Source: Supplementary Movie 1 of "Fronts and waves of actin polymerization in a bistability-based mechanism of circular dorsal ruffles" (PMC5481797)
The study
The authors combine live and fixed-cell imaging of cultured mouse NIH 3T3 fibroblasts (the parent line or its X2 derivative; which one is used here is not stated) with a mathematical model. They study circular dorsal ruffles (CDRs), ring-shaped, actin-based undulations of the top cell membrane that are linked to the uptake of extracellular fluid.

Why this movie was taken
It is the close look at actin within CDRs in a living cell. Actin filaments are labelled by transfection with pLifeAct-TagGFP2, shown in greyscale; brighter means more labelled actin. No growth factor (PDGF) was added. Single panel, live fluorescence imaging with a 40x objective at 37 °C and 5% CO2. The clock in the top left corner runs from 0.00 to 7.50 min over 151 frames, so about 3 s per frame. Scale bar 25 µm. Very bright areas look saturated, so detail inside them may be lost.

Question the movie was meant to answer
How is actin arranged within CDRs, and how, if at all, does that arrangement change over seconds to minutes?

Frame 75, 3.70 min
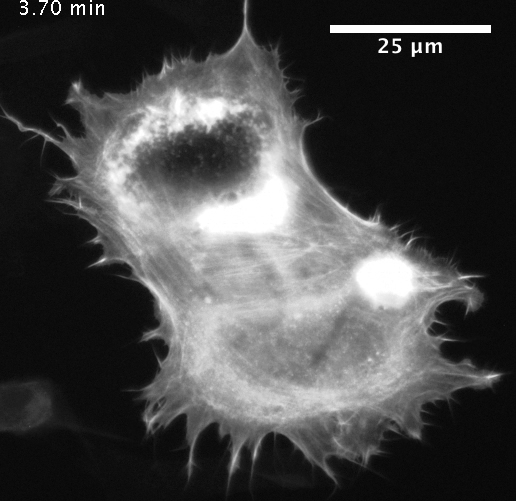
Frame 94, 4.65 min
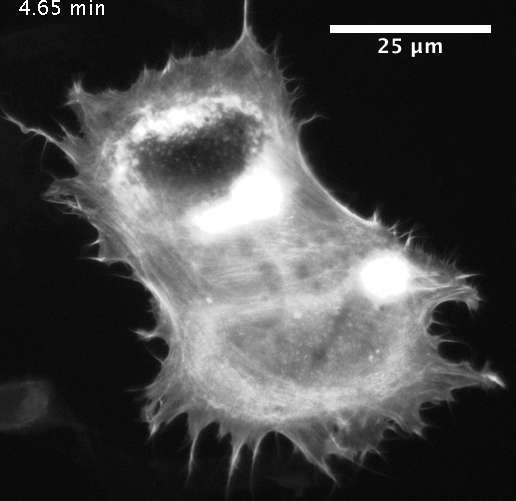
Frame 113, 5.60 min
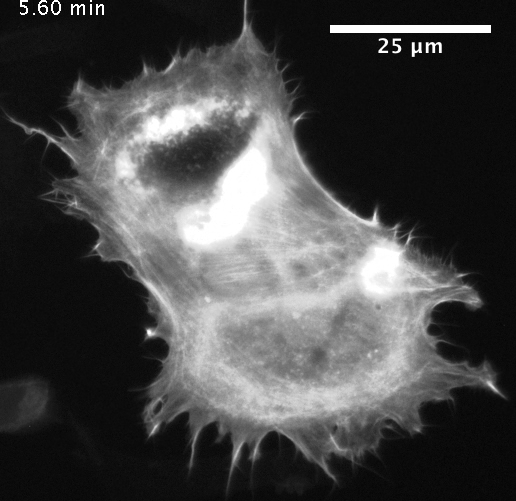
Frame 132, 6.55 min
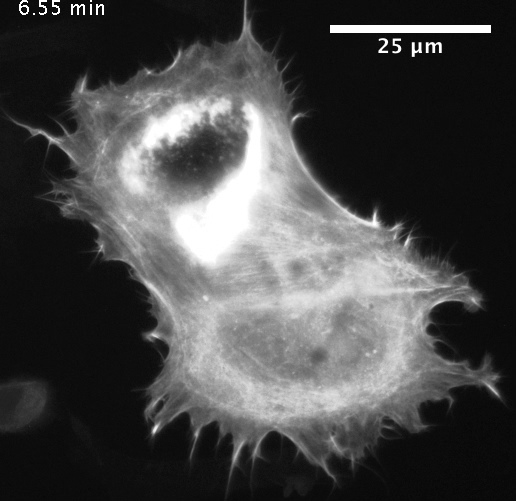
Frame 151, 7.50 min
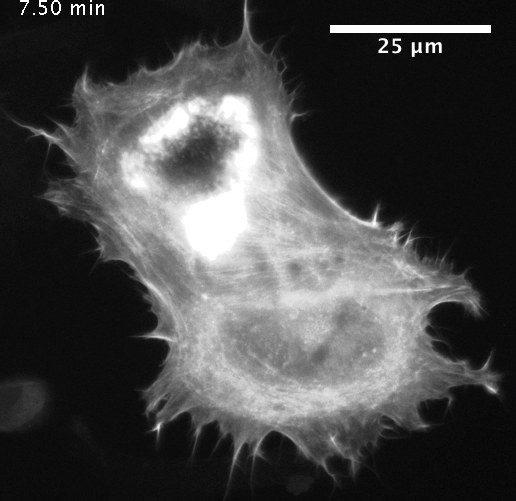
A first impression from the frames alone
The smooth wall drops a veil into the ring within one 3 s frame, then becomes granular. Seen: between frames 132 and 133 the sharp, smooth inner face of the wall gains a less dense fringe more than 1 µm wide over the depleted interior. By frame 138 that face is folded and granular, and the ring then narrows fastest. Elsewhere the boundaries move about 1-3 µm per minute, so a step this fast is out of character for assembly. Inference: a tall membrane sheet lost support and toppled, converting a stalled wall into an inward-moving one. A mechanical collapse as the start of closure is not covered by the background.

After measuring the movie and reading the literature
An actin wall jumps inward within three seconds
Once, in one ring of one cell, a stretch of bright actin wall that had been fading and backing away jumped inward along about 5 µm within a single 3-second frame while the blurred glow beside it dropped, which fits a tall flap falling inward, but depth was not imaged and the ring had already been shrinking for minutes.

What is missing comes first: nobody measured depth. The movie is one widefield plane with a saturated wall and no membrane label, so whether a sheet fell cannot be shown, and everything below is one event in one ring.

A circular dorsal ruffle is a ring of actin on the top of the cell. One side of this ring is granular; the side near the concave cell edge is a compact bright wall. The first reader saw the wall drop a 'veil' inward between frames 132 and 133.

The jump is real. That step holds the largest local brightening in the cell over 150 steps, about 7 µm². The inner face advances typically 0.6-0.9 µm along about 5 µm of wall. The cell does not shift or lose focus, and the compression refresh falls elsewhere. The same stretch had faded and retreated for about 30 s before.

The best evidence for movement in depth is a drop in the blurred glow over the dark floor beside the wall. Of 29 testable brightenings, only this one shows it (-5.0 grey; next -0.48), and it is the lowest of 150 steps at four brightness gates. Light leaving an out-of-focus sheet would do this; new actin assembled in place would not obviously do so.

Other measurements go against a falling flap. The peak edge gradient barely changes at 133, although the foot of the edge narrows from 1.17 to 0.70 µm. The glow did not build up while the wall faded, and it recovers within two frames. Summed signal rises. Over four steps the edge averages 0.16 µm/s, close to the paper's 0.18 µm/s for actin clusters. I put a falling flap at about 55% and fast in-plane protrusion at 30%.

The claim that collapse begins closure came out against. The ring had been shrinking for over four minutes and had shrunk at 46 µm²/min earlier, close to the brief 55 after the event. A pause at frames 126-131 ended at about this time, once.

The paper's kymographs from this movie cross the opposite, granular side, its sketch shows upright ridges, and its model leaves out large deformation. The nearest paper I opened, PMC8042924, shows dorsal ruffles buckling and folding onto themselves in 3D after Rac1 is switched off. What is left as new is one spontaneous case in a fibroblast circular ruffle. The other movies opened offer no comparable view.

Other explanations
(a) Fast in-plane actin-driven protrusion of the wall lip, about 30%. FOR: 0.16 µm/s averaged over 12 s is close to the paper's cluster speed (0.18 µm/s) and to the 0.13 µm/s extrapolated just after formation and before closure in PMC4289068, so '1-3 µm/min elsewhere' understates what assembly can do; summed signal rises; no prior glow build-up; peak gradient unchanged. AGAINST: 0.31 µm/s in the first step along 5 µm at once, and the halo drop, absent in the other 28 testable brightenings.
(b) Recoil or buckling of a wall that had bent outward, about 10%. FOR: the patch returns to ground held 30 s earlier. AGAINST: nothing decisive; 2D cannot separate it from the lead reading.
(c) Acquisition, compression or focus artefact, <3%. AGAINST: controls; the jump is local.
(d) Membrane detaching from actin, as in Dictyostelium cups, about 2%. AGAINST: what moves carries LifeAct, so it is not bare membrane.

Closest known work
Nearest: PMC8042924 (opened; passages and a section). Light-sheet imaging of dorsal ruffles driven by light-activated Rac1; after Rac1 is switched off, ruffles buckle, split, recoil and fold onto themselves, leading to cup closure. Same: a dorsal actin sheet folding or collapsing. Differs: RPE1 cells, optogenetic (with PMA for the closure data), true 3D. Left as new here: only a spontaneous fibroblast circular ruffle, one event, with a one-frame jump and a drop in out-of-focus light.
PMC8355319 (opened; passages): macrophage ruffles collide, or one rolls over and fuses back with the plasma membrane; different cell and ruffle type.
PMC4289068 (opened; passages): same group; fibroblast circular ruffles stall then reverse at edges, and fronts with a halo, taken as tall, tend to decay; no toppling in the passages read.
PMC7614961 and PMC7616836 (opened; passages): cups close after stalling, at lip or base; the second notes mammalian flaps that fold back.
PMC11507850 (opened; passages): reviews tent-pole veil collapse in macrophages.

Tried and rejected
Focus jump, stage shift, compression refresh at 133: rejected. Whole-ring masks at 130 and 150: discarded because the dark region leaked; at 110 the swept area was the largest but the peak advance was not. Signal conservation: inconclusive, saturated; summed signal rises. Edge sharpening as proof of coming into focus: mixed, foot narrows but peak gradient does not clearly rise, so my earlier 'sharp edge' argument is withdrawn. Glow build-up before the event: looked for, not found. Second patch at 141→142 as a repeat: no halo drop. 'Starts closure' and 'narrows fastest': not supported. Detector on s5: small patches only, weak comparison because cell and display scaling differ.

